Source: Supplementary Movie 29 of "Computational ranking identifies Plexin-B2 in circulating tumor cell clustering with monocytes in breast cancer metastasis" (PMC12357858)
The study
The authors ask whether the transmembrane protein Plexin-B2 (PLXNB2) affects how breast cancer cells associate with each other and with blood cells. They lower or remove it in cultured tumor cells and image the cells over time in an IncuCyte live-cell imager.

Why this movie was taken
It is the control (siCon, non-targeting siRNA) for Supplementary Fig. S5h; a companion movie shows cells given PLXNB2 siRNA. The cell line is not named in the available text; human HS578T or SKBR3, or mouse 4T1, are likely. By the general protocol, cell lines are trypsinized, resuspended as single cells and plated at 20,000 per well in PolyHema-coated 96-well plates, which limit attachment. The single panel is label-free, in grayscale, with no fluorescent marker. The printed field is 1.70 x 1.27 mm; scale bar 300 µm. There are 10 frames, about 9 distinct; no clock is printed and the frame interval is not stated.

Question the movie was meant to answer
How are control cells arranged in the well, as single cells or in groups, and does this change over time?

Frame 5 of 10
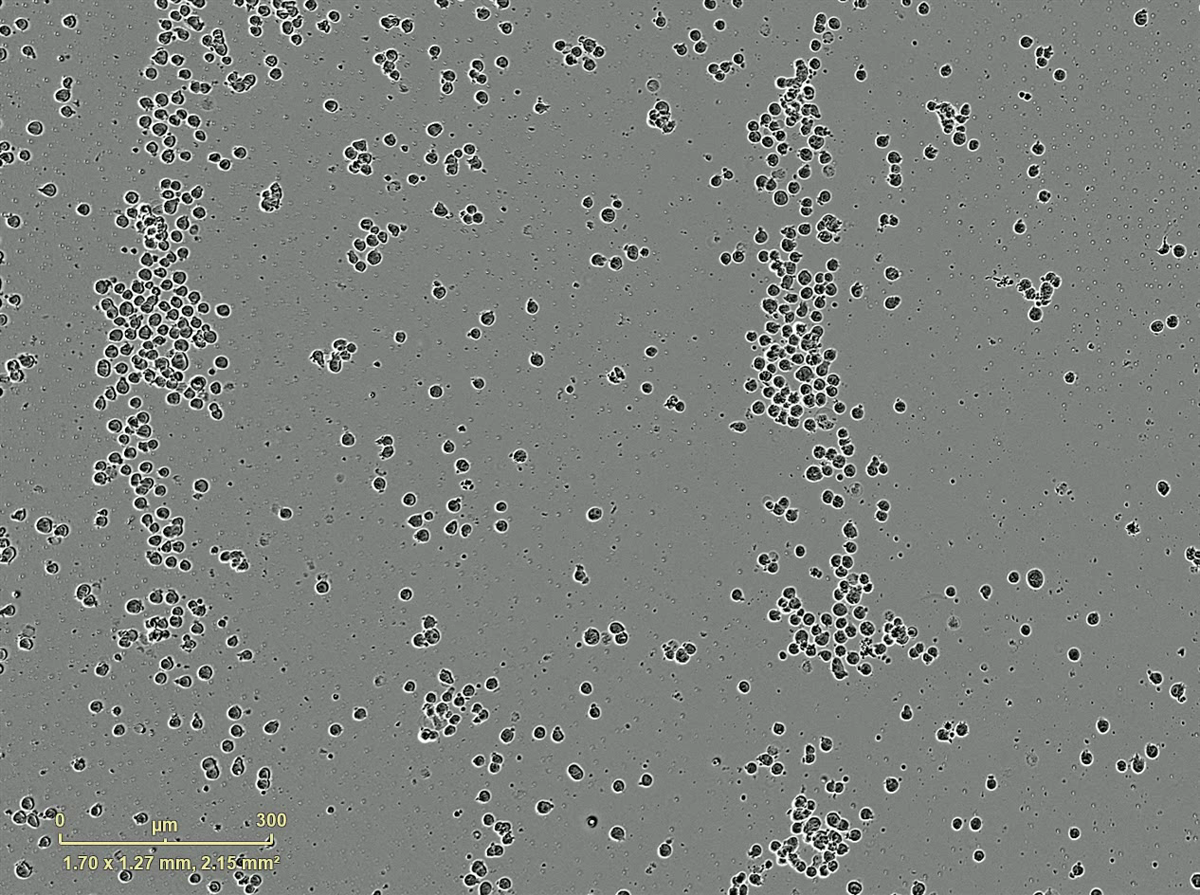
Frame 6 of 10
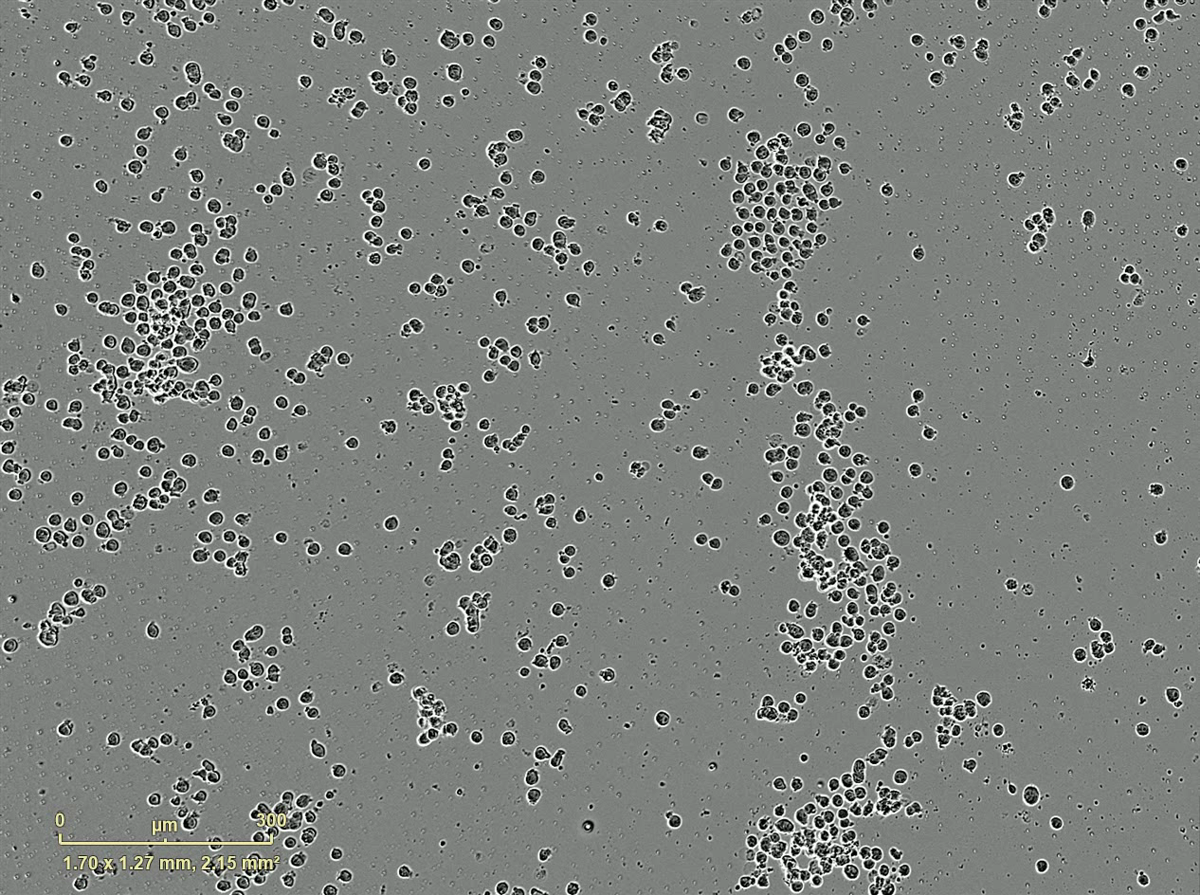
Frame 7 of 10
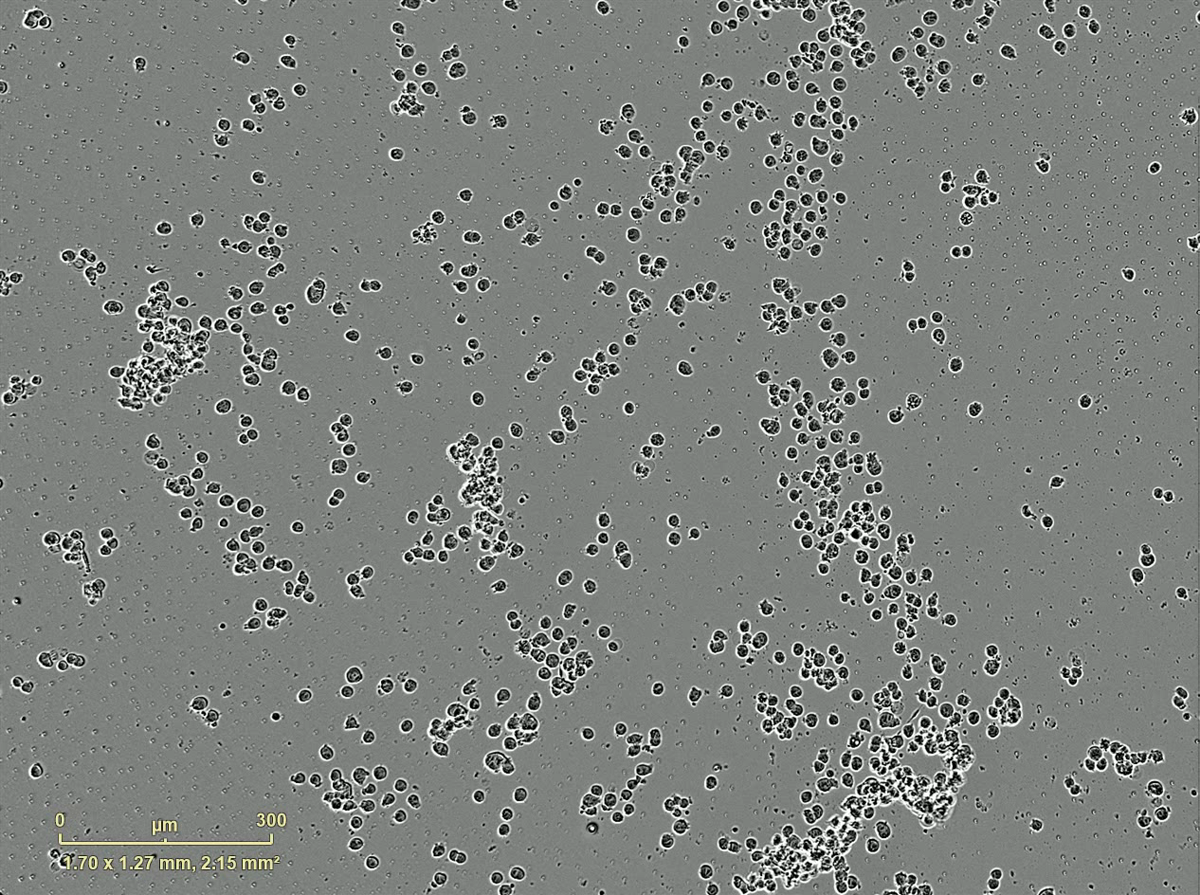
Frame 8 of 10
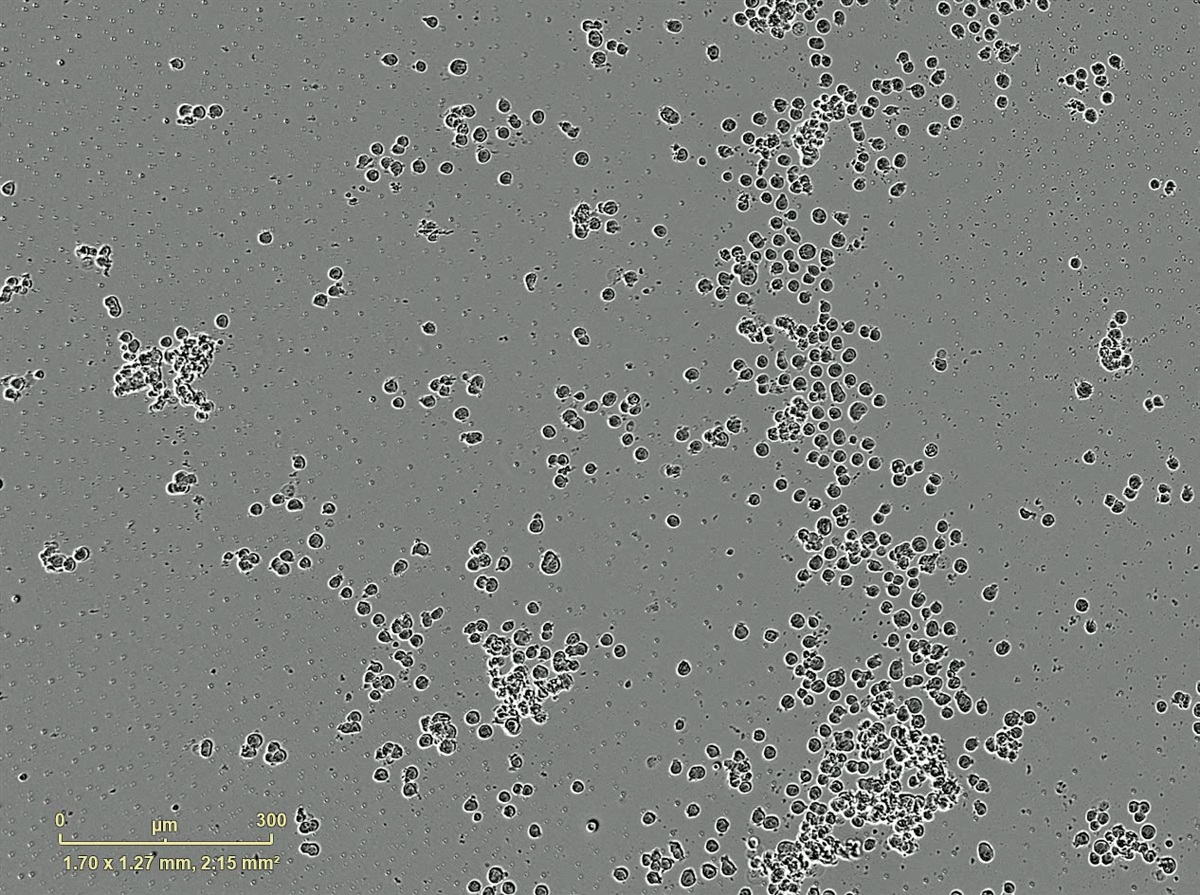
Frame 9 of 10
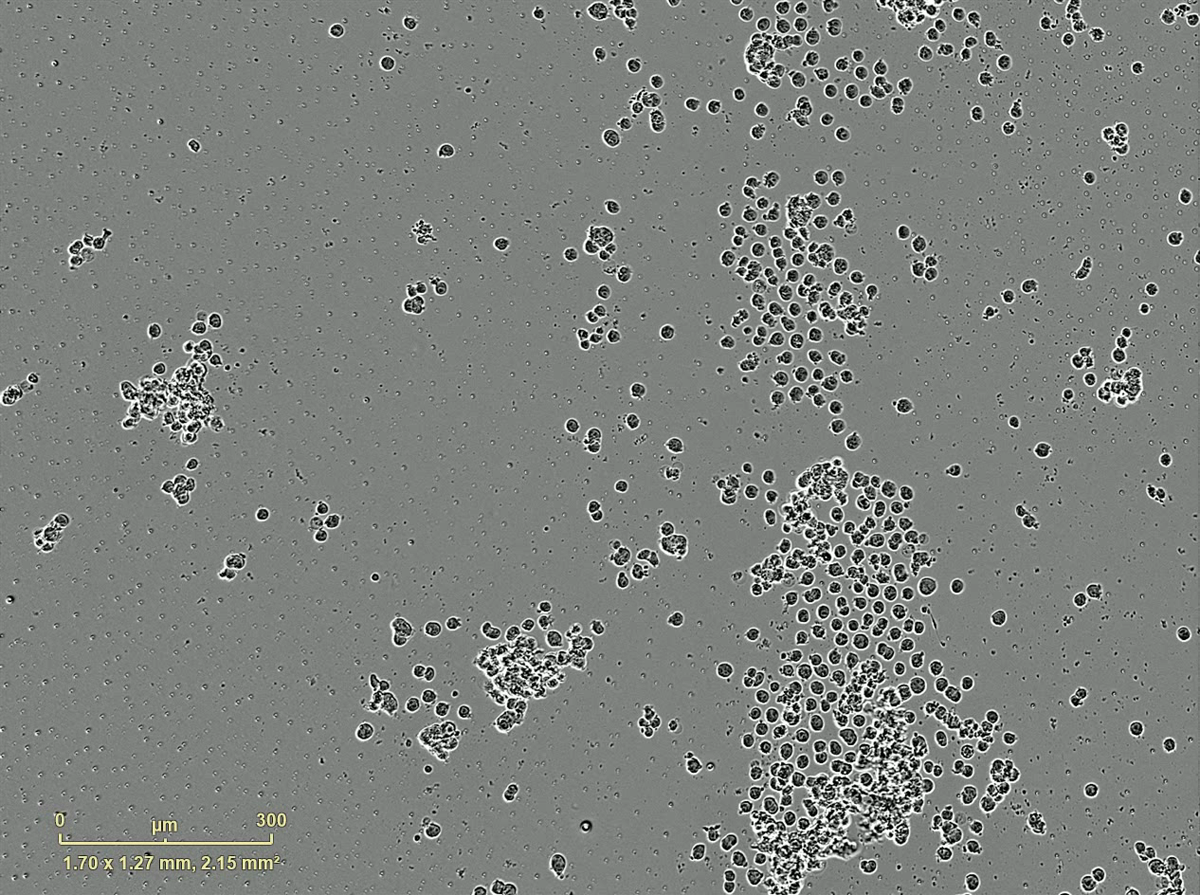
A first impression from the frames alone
Crowded cells form a near-regular lattice with gaps and do not touch. Seen: dozens of round cells lie almost evenly spaced, separated by thin clear gaps. Earlier measurements gave about 19 µm between centres in frame 6 and about 22 µm in frame 9, for cells about 17 µm wide. They do this at high density, directly beside cells whose borders merge. Cells simply swept into a dip should jam into contact, and sticky cells should form irregular chains. Inference: a soft repulsive layer (thick hyaluronan or mucin coat), short cell processes, or a dynamic agitation pattern could hold neighbours apart while something else holds them together. Phase halos exaggerate rim gaps but do not explain even centre spacing. The wider later spacing also argues against steady tightening of the whole raft.

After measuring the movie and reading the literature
Crowded tumor cells end up spaced, not touching
In one well of mouse 4T1 breast cancer cells on a non-stick surface, many cells in a loose crowd are separated by gaps of a few micrometres in the last image, arranged like soft-edged discs in a fluid rather than a crystal; the cause is unknown.

First, what could not be tested. There is no membrane label, no coat assay, no beads, no second 4T1 control well, and the 4T1 knockdown movie has too few crowds. The cause of the spacing, and any link to Plexin-B2, is therefore untested.

What is seen: the movie shows mouse 4T1 control cells on a non-adhesive surface. They gather into bands; part of the right band fuses into aggregates and the rest stays a crowd of round cells. I drew intensity profiles between neighbours and asked whether two halos with a valley could be seen. In frame 9 this held for about 125 of 199 crowded pairs, up from about 7 of 33 in frame 1. Sparse pairs stayed low, about 9 of 39 in frame 9. Nearest-neighbour distance in crowds rose from 17-19 to 21.2 µm, more than the cells widened.

Several measurements cut against a strong reading. Gaps between close pairs outside the densest crowd widened just as much, so only the profile test makes the change specific to crowds. 41 of 117 crowded cells in frame 9 have a neighbour within contact range. Isolated cells also read larger and their halo shifts late. One frame-9 raft is no more spaced than hard discs, and one frame-6 raft is tighter.

The 'near-regular lattice' is not supported. Frames 4 and 6 are no more ordered than hard discs of the same sizes; frame 9 is more ordered (psi6 0.477 against about 0.41), but a hexagonal lattice with 10% jitter would score 0.72. Disordered discs with a larger exclusion come close to frame 9, although no single version fits order, gap and contact fraction together.

A likely reading is a loose fluid of cells with short surface spacers. Small dark protrusions are visible but were not counted. A coat has a plausible size. Merging of touching cells into aggregates can explain the gaps but not, in a simple deletion test, the order. In MDA-MB-468, the one other line measured, crowds stay in contact (0.11-0.18 resolved).

The nearest known case I opened is loose tethered clusters of adherent 4T1. The source prints this crowd in Supplementary Fig. S5h without comment and plots cluster area and number, with clusters defined by object area. Some of that area may be cells that are near but not attached; this is inference, since the masks are not available. The value is a caution about the assay.

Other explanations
1. Hard discs merely gathered together: sufficient for frames 4 and 6, and for frame 9 if true contact is 2-3 px larger than assumed. Against: touching pairs here and MDA-MB-468 rafts mostly read 1.5-3 px. About 20%.
2. Survivorship (touching cells merge into aggregates, leaving separated singles): deleting touching cells from frames 3-8 gives wide gaps (5.1-10.6 px), so it can explain the gaps, but psi6 stays 0.395-0.441 and CV 0.204-0.251, against 0.477-0.487 and 0.15-0.18 in frame 9. A full merging simulation was not run. About 15%.
3. Phase halo, focus or cell-size reading: the halo shifts outward late and non-crowd gaps widen equally, which favours it; sparse pairs staying at 0.23 resolved speaks against. About 8% as the whole cause.
4. Hyaluronan or mucin coat (part of the 50%): about 10%. Size plausible (2.2 and 4.4 µm coats quoted for other cells); untested here.
5. Membrane tethers as in adherent 4T1: none resolved here. About 4%.
6. Agitation or convection alone: can gather and loosen cells but sets no minimum distance. About 3%; not tested.

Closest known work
Nearest opened: PMC5862898 (passages): 4T1 cells in loose clusters held by E-cadherin tethers. Same line, together but apart; differs in being adherent, with visible long tethers. What is left as new is only a measured late spacing of crowded non-adherent 4T1 cells in one well.
PMC12357858 (source, opened): same assay and image (S5h); scored as cluster area and number, spacing not analysed.
PMC7312511 (passages): hyaluronan coats; quotes 2.2 and 4.4 µm for other cell types; concerns cell-to-plastic adhesion.
PMC12448319 (abstract only): pericellular matrix and cell packing density in Xenopus gastrula; tissue, not suspension.
PMC7847029 and PMC5828067 (abstracts only): live imaging of MCF-7 aggregation; no spaced rafts mentioned in the abstracts.

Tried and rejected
Fixed-region hard-disc comparison: superseded because it ignored aggregates as obstacles and used hand-picked regions; its adverse results are kept above. Patch matching for raft persistence: uninformative, a known aggregate also failed. siPB2 comparison: too few crowded cells. Searches for plate-vibration artefacts and for 4T1 coats: no direct measurement found.

